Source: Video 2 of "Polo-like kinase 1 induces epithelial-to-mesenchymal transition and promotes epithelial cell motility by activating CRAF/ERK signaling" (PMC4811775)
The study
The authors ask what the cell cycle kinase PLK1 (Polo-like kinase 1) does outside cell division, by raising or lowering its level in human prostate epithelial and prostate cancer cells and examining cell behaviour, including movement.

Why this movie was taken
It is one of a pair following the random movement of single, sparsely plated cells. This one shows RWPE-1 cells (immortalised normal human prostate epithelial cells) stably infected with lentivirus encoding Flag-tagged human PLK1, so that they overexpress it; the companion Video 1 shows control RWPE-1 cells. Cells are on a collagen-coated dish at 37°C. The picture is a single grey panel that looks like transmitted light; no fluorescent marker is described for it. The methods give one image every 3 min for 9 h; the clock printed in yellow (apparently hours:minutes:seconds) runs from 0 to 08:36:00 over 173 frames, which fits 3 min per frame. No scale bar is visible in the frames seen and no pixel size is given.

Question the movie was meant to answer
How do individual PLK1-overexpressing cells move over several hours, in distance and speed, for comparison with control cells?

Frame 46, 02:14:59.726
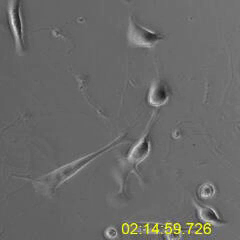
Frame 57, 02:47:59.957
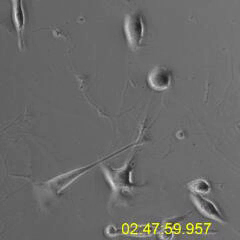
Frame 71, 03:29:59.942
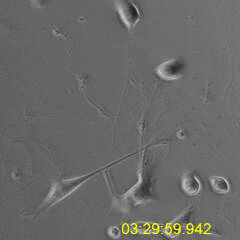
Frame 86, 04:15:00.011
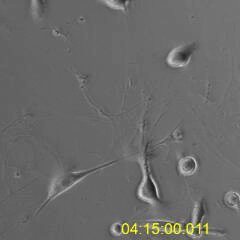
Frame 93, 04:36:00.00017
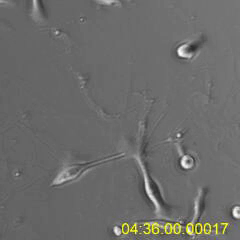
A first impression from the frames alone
The most persistent traveller is compact, while the stretched cells mostly pull against themselves. Seen: after rounding, the compact cell glides away on a gently curving path for more than four hours. It stays a rounded teardrop with no broad lamellipodium resolved. The lower cell later also advances steadily in compact form. The long-process and spindle cells, which look more mesenchymal, spend hours stretched between anchors and repeatedly lose their fronts. Established: cells can switch between adhesive mesenchymal and low-adhesion, contractile modes. Inference: PLK1 overexpression may yield mixed migration modes, with persistence coming from the compact mode and not from spindle elongation. This would refine a simple account in which a mesenchymal shape equals motility. The relief-like contrast shades one side, so a thin lamella could be missed.

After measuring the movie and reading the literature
Compact cell glides straight; stretched cells catch up
A compact prostate cell making extra PLK1 travels almost straight for hours, but two of three stretched neighbours also make fast, equally straight runs once they begin to shorten, so the movie does not show a separate way of moving.

What cannot be tested comes first: the movie is grey transmitted light with no adhesion, actin or myosin signal and no inhibitor, and only five PLK1 cells could be followed. A low-adhesion, contractile mode is therefore neither shown nor excluded.

The compact cell does glide away. In frames 51-124 (3.6 h) its net displacement is 90 px of a 94 px path, at 26 px/h, and template matching agrees. A second compact cell moves at 19 px/h with a straightness of 0.98. The background is still apart from one 2.4 px step. In the control movie, seven of seven tracked cells, mostly compact, move only 1-8 px/h, so compactness alone does not give travel.

The contrast with stretched cells holds in part. Over frames 46-138 the two central stretched cells have straightness of 0.53 and 0.24, and the upper cell is slowest when longest, 6-8 px/h. But two of three stretched cells have 1.6 h windows as straight as the compact cell and faster: 32 px/h at 0.97 and 45-46 px/h at 0.97-0.98 (the second confirmed in a check with modest match quality). The third never exceeds 0.93. These runs come as the cells shorten, which is measured for the upper cell and judged by eye for the spindle. Within cells, shape and speed show no significant relation in three of three tested, with signs that disagree.

A front on the compact cell is seen for part of its path. A faint taper points ahead in frames 80-110; its reach ahead exceeds that behind in 13 of 16 frames at 76-91, but only 9 of 15 earlier and 5 of 11 later, and refocusing blurs 92-112. The second compact cell is longer ahead than behind in 33 of 35 frames. The visible fan of the upper cell passes the same measure in 28 of 29 frames. A round reference cell is near symmetric in two frames and longer on the opposite side in two.

The simplest account, inferred, is one crawling programme at different phases: a single front runs straight, while opposed fronts stall until one end lets go. A weak benefit of compact shape remains possible.

The source paper plots tracks and velocity and reports spindle shape, without linking them. Rounded and bipolar migration in prostate cancer lines (PMC4761374) and slowing by competing protrusions (PMC12757058) are already published. What is left is a small case of known behaviour.

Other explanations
1. Distinct low-adhesion contractile mode, about 0.08. For: smooth rounded teardrop, no front measurable in parts of A's track. Against: forward taper in 13 of 16 frames at 76-91; no blebs resolved; flat collagen. Untested without markers.
2. Compactness itself favours persistence, without a separate mode, about 0.15. For: whole-period straightness A 0.96, G 0.98 against C 0.53, D 0.24; B slowest when longest. Against: B 0.97 and C 0.98 in long windows; A and G trend the other way, not significantly; A was chosen because it goes straight; 7 control cells are stationary though mostly compact.
3. Contact with neighbours or crowding sets the difference (C and D share a crowded area, A leaves it), about 0.05 as main cause; not separable here.
4. Drift or floating, about 0.02: background fixed apart from one 2.4 px step.

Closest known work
Nearest: PMC4761374 (opened): rounded versus bipolar migration scored by time-lapse in prostate cancer lines, changing with matrix. Same kind of mixed modes; differs in cells and matrix, no PLK1. Left as new: only the anecdote that PLK1-overexpressing RWPE-1 cells on collagen also show both shapes while moving.
PMC12757058 (opened): competing protrusions reduce polarity and travel, with stick-slip length-speed cycles; macrophages and endothelial cells on networks.
PMC4811775 (source; opened): same movie and speed gain, no shape split.
PMC5664070 (opened): group's review; spindle shape and velocity only in the passages read.
PMC8423822 (opened): melanoma modes with speed and directionality in channels.
PMC6635457 (opened): ERK/RSK control of edge dynamics and persistence; no PLK1 or shape test.
PMC3737202 (opened): persistence control in elongated and rounded movers; different cells.

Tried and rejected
Outline-based front measure leaked into background (values over 60 px), replaced by sector profiles. The claim that the compact cells go faster when longer was dropped: not significant in non-overlapping blocks. C's early straightness of 0.99 was dropped. Automatic tracking of A failed before frame 51; B's track after about frame 66 touches the edge and was cut. Control segmentation mostly failed; template matching was used and recovered A, B and G. Length of C and D could not be measured in the cluster. Literature searches for a 2D shape-persistence survey gave no direct match.

